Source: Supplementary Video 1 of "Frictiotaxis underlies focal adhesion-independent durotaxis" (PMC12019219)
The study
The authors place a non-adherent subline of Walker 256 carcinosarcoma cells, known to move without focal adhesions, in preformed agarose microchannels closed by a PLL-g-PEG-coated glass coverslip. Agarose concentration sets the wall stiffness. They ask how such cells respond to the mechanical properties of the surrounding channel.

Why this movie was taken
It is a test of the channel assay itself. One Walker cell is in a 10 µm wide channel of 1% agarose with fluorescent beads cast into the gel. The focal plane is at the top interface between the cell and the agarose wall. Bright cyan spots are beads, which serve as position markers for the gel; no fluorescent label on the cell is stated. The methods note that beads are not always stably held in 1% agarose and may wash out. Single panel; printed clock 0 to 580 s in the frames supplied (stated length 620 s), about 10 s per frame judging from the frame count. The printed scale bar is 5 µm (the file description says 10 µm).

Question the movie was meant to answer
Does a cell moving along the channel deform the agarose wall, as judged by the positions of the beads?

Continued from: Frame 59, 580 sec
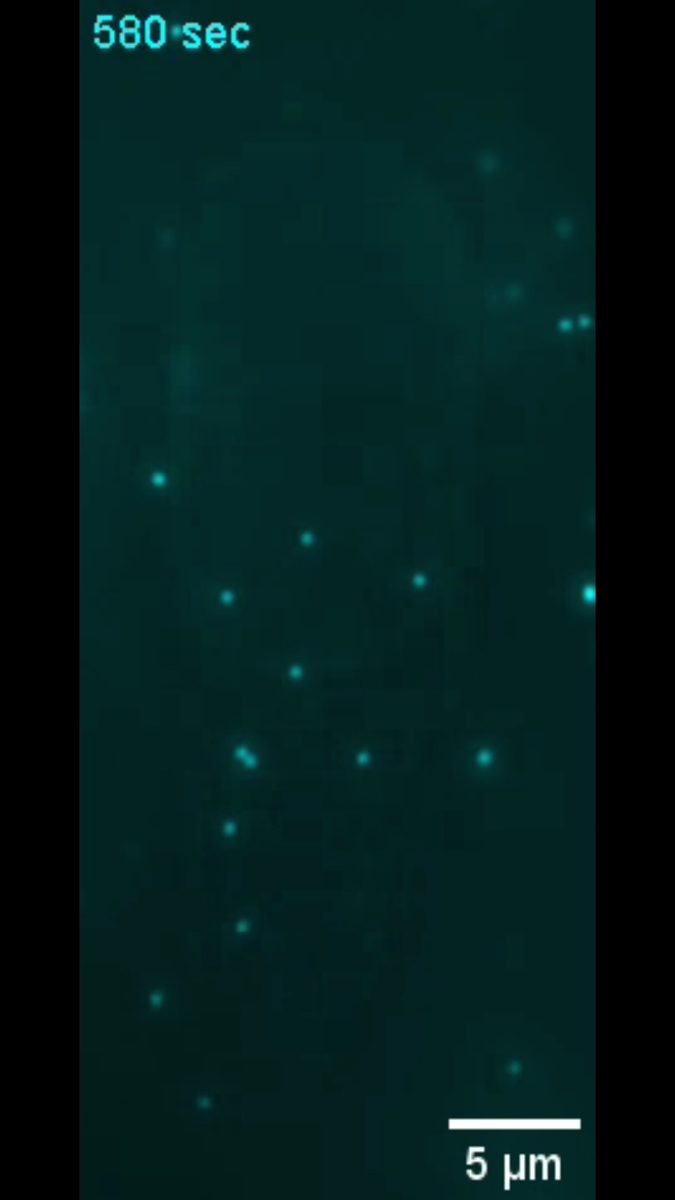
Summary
A Walker cell confined between an agarose roof and a non-adhesive coverslip is known from other work to move without focal adhesions: myosin drives cortical flow rearward, and weak wall friction turns that flow into thrust. At 0 s the cell, about 25 µm long, spans the channel beneath about ten beads. It then slides toward its blunt end. The tapered rear is drawn up steadily at about 2 µm per minute, 11 µm by 340 s. A dark margin ahead of the blunt end moves at a similar rate, and a rounded front emerges at 260 to 340 s, about 11.5 µm beyond its start. Both edges are faint and patchily redrawn by compression, but they agree. After 340 s the front contour stays fixed, and a pause cannot be told from an outline no longer refreshed.

The gel beads hold position throughout. Shifts stay within about 0.1 µm and are shared by distant references, so they fit drift. One blurred flank bead slides about 1.8 µm by 60 s and is gone by 120 s, and a faint spot appears only around 260 s. Both were probably loose.

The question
The agarose wall shows no lateral deformation of more than about 0.1 µm as the cell moves along it; after subtracting the distant references, beads over the cell deviate by about 0.05 µm at most, without a directed trend. The image redraws beads often enough to show their shared shifts of about 0.05 µm, so their stillness is not simply a frozen picture, at least to 340 s.

The movie answers the question for in-plane deformation over the first 340 s. The cell moves by more than 40% of its length under the beads, and those first covered by its tapered end do not recoil after the rear has passed. Roof lift along the viewing axis is poorly tested, few sharp beads lie over the final front, the tapered end may press only lightly, and smaller strains remain possible. The moving flank bead is not good evidence of deformation, because its neighbours stayed put.

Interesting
1. A diffuse glow near the channel edge gains a compact brighter part by 100 to 120 s and brightens clearly at 260 to 300 s, while one of two blurred spots on the opposite side dims in steps at about 200 to 240 s. Both changes come as the front or its dark margin arrives, so the cell probably alters the light from out-of-focus beads, or shifts them axially. Stepwise dimming fits bleaching poorly, though compression can also make steps. Confidence is low to moderate. Z-stacks before, during and after passage, with cell-free channels as controls, would separate these.

2. The flank bead moved outward and toward the leading blunt end, opposite to the drag expected from rearward cortical flow. Its forward component, about 1.4 µm in 60 s, is close to the advance of the rear, so it may have been carried by the cell surface or by fluid squeezed past it. Confidence is moderate that it was loose, low on the cause. Tracer beads imaged with a labelled membrane and cortex would test this.

3. Front and rear travel almost the same distance, so the cell keeps its length instead of stretching and snapping forward. That fits continuous cortical flow slipping on the walls better than cycles of extension and retraction. Confidence is moderate for the translation, low for the mechanism, since no cortex is labelled. Labelled myosin, blebbistatin and brightfield tracking of both ends would test it.

